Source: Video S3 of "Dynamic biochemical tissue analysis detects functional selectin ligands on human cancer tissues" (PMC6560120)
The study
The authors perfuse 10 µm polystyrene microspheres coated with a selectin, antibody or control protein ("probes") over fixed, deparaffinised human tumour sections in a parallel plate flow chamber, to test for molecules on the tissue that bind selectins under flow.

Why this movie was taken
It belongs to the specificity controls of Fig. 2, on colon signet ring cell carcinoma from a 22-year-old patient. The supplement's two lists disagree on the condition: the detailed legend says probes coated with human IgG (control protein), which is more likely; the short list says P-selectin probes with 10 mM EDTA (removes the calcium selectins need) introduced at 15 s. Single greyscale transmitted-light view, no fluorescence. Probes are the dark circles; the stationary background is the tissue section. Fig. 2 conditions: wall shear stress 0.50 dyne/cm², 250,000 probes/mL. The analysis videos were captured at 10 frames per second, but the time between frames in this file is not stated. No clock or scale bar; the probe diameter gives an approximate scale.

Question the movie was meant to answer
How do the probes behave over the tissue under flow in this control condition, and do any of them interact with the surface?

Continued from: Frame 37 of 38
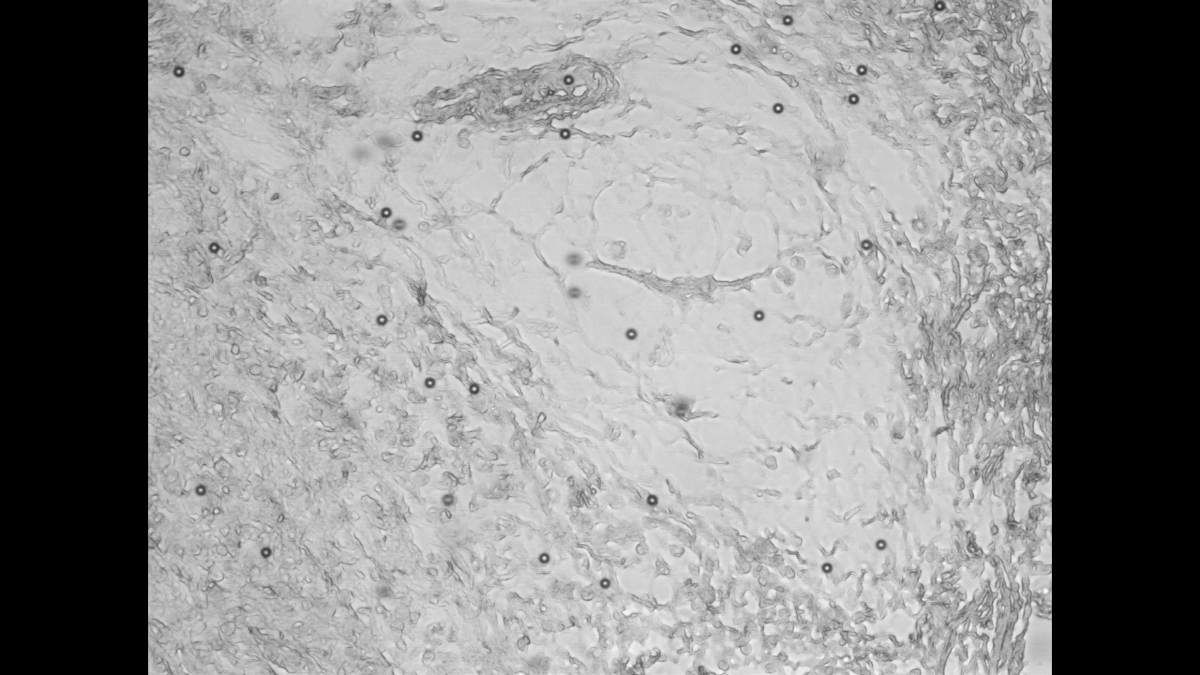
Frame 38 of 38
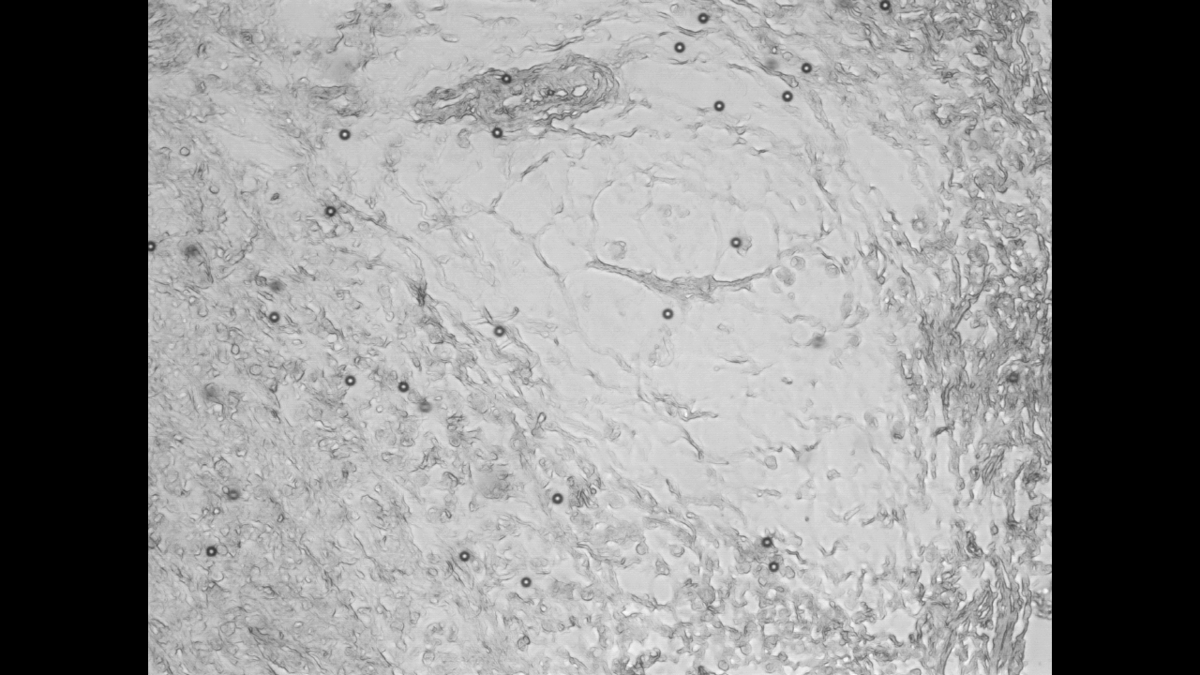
The tissue ends the movie holding none of the probes. Steps returned to about 4 to 12 diameters, most roughly double the last, confirming that the shared slowing did not come from binding. The defocused probe over the fibres in the lower pale region has left them, probably travelling about 23 diameters, so its overlap was not attachment.

The probe that sped up after clearing the dark tuft kept its new pace, about 9.5 diameters, and just passed a neighbour that made 4.5. A lasting change suits a probe lifted to a new height by the relief rather than a bond that briefly held it. The probe on the presumed vessel kept moving at about 6, its neighbour below at slightly more, and the presumed creeper held about 7.

The one long hold was therefore exceptional, probably tissue relief or weak nonspecific contact, although relief along the dense margin changed the pace of several other probes. With no lasting arrest or sustained rolling, contact and flow alone do not produce general adhesion here. This supports specificity but cannot settle which control was filmed, and brief tethers between frames could be missed.

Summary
Fixed signet ring cell carcinoma forms the chamber floor, and coated microspheres sample it as stand-ins for circulating cells. Specific capture would need a selectin to grip suitable glycans in the presence of calcium. In this control either the lectin is absent (IgG) or the calcium is removed. Only frame numbers are available as times.

Probes are swept across dense tissue, the pale mucin-like region and the presumed vessel throughout, and the tissue accumulates none. In frames 3 to 9 the quicker sharp probes slow from about 8 to under 6 diameters per full step while most slower ones hold their pace, so the quicker ones are probably settling toward the wall. From about frame 20 to 29 one probe beside the lower dense tissue creeps, mostly less than half a diameter per step, sliding diagonally across the stream. It swings back the other way at frame 30, speeds up at 31, and moves freely by 33.

Speeds differ several-fold and rise with defocus, so they probably reflect height in the shear gradient. One step in every five is half-length for nearly all probes; such strict regularity points to how the file was sampled, not to flow or adhesion.

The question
Under this control condition, probes travel with the fluid over every tissue type, and contact alone does not produce general adhesion. Frames 20 to 31 show the one long interaction, a hold and release that is more likely snagging or weak nonspecific contact than selectin binding. Relief at the dense margin also slowed another probe briefly (frames 22 to 24).

The paper's Video S1 gives the comparison: over the same field, hundreds of P-selectin probes adhere, on the pale region as well as dense tissue. This tumour therefore offers ligands, and the absence of capture here reflects the control condition rather than an inert surface. Nothing is attached when this clip begins and no wave of release follows, so it shows no sign of EDTA arriving. That favours IgG without proving it, since a clip taken after complete release would look alike. Height is not measured, and brief tethers could fall between frames.

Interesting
1. The dense margin delayed one probe, which slid sideways, turned and escaped (frames 20 to 33). A raised ridge may trap and steer particles mechanically, or exposed matrix may be slightly sticky. The bent path favours relief, with moderate confidence, from a single event. Mapping surface height and perfusing inert, passivated probes over the same spot would separate them.

2. Relief may reset a probe's height. One probe sped up about two and a half times after passing a dark tuft and kept the new pace (frames 36 to 38). Others sped up moving from the pale region onto fibres (frame 14), on leaving dense tissue (frame 19) or past the fibre knot (frame 33), while many did not. Tissue architecture could thus alter contact time and bias where ligands are detected. Confidence is moderate. Three-dimensional tracking with repeated passes over mapped tissue would test it.

3. The mucin-like region retained no probes here, yet P-selectin probes adhere on it in Video S1. It therefore probably carries selectin ligands but little nonspecific stickiness. I am confident of the absence of capture, but not of the region's identity. Mucin and sialyl Lewis x staining of this field would show what the probes are reading.

